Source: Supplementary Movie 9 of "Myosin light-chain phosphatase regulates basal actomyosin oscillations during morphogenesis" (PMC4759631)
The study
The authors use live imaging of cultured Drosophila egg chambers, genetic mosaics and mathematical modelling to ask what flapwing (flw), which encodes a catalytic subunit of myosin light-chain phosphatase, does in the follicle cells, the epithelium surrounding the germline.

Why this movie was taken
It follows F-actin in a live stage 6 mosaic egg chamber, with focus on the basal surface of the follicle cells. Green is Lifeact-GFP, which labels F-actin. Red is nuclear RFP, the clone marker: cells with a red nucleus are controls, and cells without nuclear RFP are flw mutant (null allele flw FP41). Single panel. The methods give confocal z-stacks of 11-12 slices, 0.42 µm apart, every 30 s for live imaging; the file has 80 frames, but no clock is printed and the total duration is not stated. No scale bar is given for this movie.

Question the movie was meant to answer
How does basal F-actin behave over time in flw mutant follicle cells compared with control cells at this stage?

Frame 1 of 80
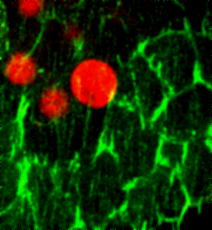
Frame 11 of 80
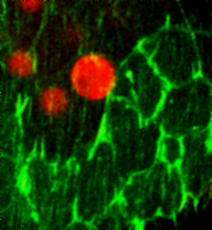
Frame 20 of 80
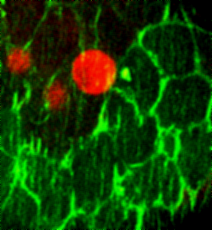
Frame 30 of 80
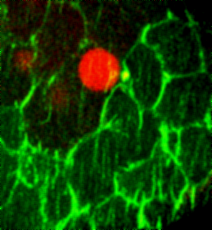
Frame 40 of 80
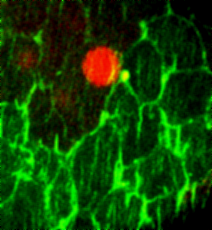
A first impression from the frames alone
An actin strand collapses into a bead, gains RFP, fails to follow the tissue, and is absorbed into the border contact. Seen: a straight Lifeact strand (frames 1-5) condenses into an isolated bead (7-14), turns angular (16-19), becomes RFP-positive (about 20-25) and rounds up at a border vertex (37-48). It is then drawn out along the contact (52-64) and is no longer separate in a thick actin band by 66-75. Equally bright actin nodes carry no RFP, so simple bleed-through is unlikely. The bead keeps its place or slips slightly backward while the surrounding mutant junctions move forward along the fibre axis, so it is probably not fixed to the mutant cortex. Inference: it may be the tip or a pinched fragment of a control cell reaching into or under a mutant cell, later retracted or taken up. An actin-coated vesicle holding RFP, or a matrix-anchored remnant, would also fit. RFP arriving after the actin is the unusual part.

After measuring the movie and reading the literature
Bright actin bead stays put as cells migrate
At the edge of one mutant patch in a rotating fly egg chamber, one actin strand shrinks into a bright bead that lags nearly still for about 25 minutes while neighbouring cells slide past, but clipped green values leave open whether its red signal is real and whether it came after the green.

The tests that would decide this (unclipped channels, separate z-slices, membrane and matrix markers) cannot be run on this file, and everything below is one bead in one egg chamber.

In stage 6 egg chambers follicle cells crawl over their basement membrane. Here one actin strand beside the largest control nucleus, at the edge of a flw mutant patch, shortens by frame 14 into a compact bead, sits at the border until about frame 60, is drawn out along it, and is lost in a thick actin band by about 66-68. That sequence is seen.

The bead lags the tissue. Between frames 7 and 58 (about 25 minutes at the stated 30 s) it moves about 4 px in y, while 10 of 11 comparison patches move 15-30 px. A test run after the first draft tracked every long-lived bright focus by one rule: the bead drifts 0.04 px per frame in y, and 0 of 13 others present early are as slow as 0.1. But over the whole movie 14 of 47 others drift at 0.2 or less, and a focus on the opposite clone border slips backward. Lagging is therefore not peculiar to this bead. It fits known biology: basal adhesions in these cells stay still relative to the basement membrane (PMC8610420), and the cells often carry retraction fibres (PMC9576270). Matrix attachment here is inferred.

The first reader's unusual point, red arriving after actin, is not confirmed. Green is clipped from the bead's first frames, red is already detectable at frames 5-7, and red then rises with the area of clipped green, nearly as well at zero lag (0.89) as at the best lag (0.92).

Whether the red is RFP is open. For: 0 of 47 other foci exceed peak red 154, against 255 in the bead, and at equal unsaturated green the bead is redder than mutant nodes. Nuclear overlap is unlikely. Against: thick nodes bleed, one mutant node reaching about 145, and a bleed-through model with true green about five times the clip reproduces the red profile while fitting the green flank poorly. I rate a real remnant and bleed-through about equally, 0.35 each.

The 2 other mosaic movies opened carry myosin, not actin, and show no such bead. The paper uses this movie only for oscillation and mentions rotation; its Supplementary Fig. 3 was not available.

Conclusion: probably a lagging border remnant or adhesion of a familiar kind. A pinched-off remnant holding control-cell material is not excluded, but untested.

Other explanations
Ordinary actin adhesion or node plus green bleed-through from a very bright, clipped body (0.35). FOR: red and green grow together; thick nodes bleed (to 143-146 in a mutant node); a model calibrated on unsaturated nodes reproduces the bead's red profile (rms 5.9) if true green is about 1300, some 5 times the clip. AGAINST: that model misfits the green flank (rms 13.7, against 5.4 for a green-only fit at amplitude 300 that predicts almost no red), and the steepest green slope stays at 73-76 per px while red triples.
Autofluorescent or dead-cell debris stuck on the outside (0.15). FOR: both channels, round, slow. AGAINST: it forms from a strand and dissolves into the border.
Actin-coated phagosome or RFP aggregate, i.e. uptake (0.1). FOR: red particles lie outside nuclei in Movie 1. AGAINST: 237 of 238 of those lack bright green; no engulfment is seen.
Overlap of the large nucleus (under 0.05): argued against by checks.

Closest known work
Nearest: PMC8610420 (passages read), same tissue: basal stress-fibre adhesions stay stationary relative to the basement membrane, are pulled slightly rearward at first, and last a mean of 13 min (sliding ones 34 min). Same: stationary basal structure during migration. Left as new: condensation of a border strand into one bead with strong red in it. PMC9576270 (passages read): follicle cells often have rearward-pointing retraction fibres, and protrusions overlap neighbours; no bead, no transfer. PMC11473597 (passages read): migrasomes form on retraction fibres and can be deposited along tracks; in vivo examples given are zebrafish, chick and mouse. PMC13079925 (passages read): border cells nibble nurse-cell fragments; follicle cell on germline, not follicle cell on follicle cell.

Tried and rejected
Nuclear overlap. Duplicate or spliced frames. RFP lagging actin: zero-lag correlation almost equals the best lag, and green is clipped. Clipped-Gaussian recovery of true green: fits degenerate, not used. Red haze to assign the cell of origin: none detectable between strand and nucleus in frames 1-4 beyond nuclear blur. 'The bead alone stays still': rejected, 14 of 47 other foci are slow. Border focus (93,32) has control haze; mutant node (202,152) used as bleed-through control.

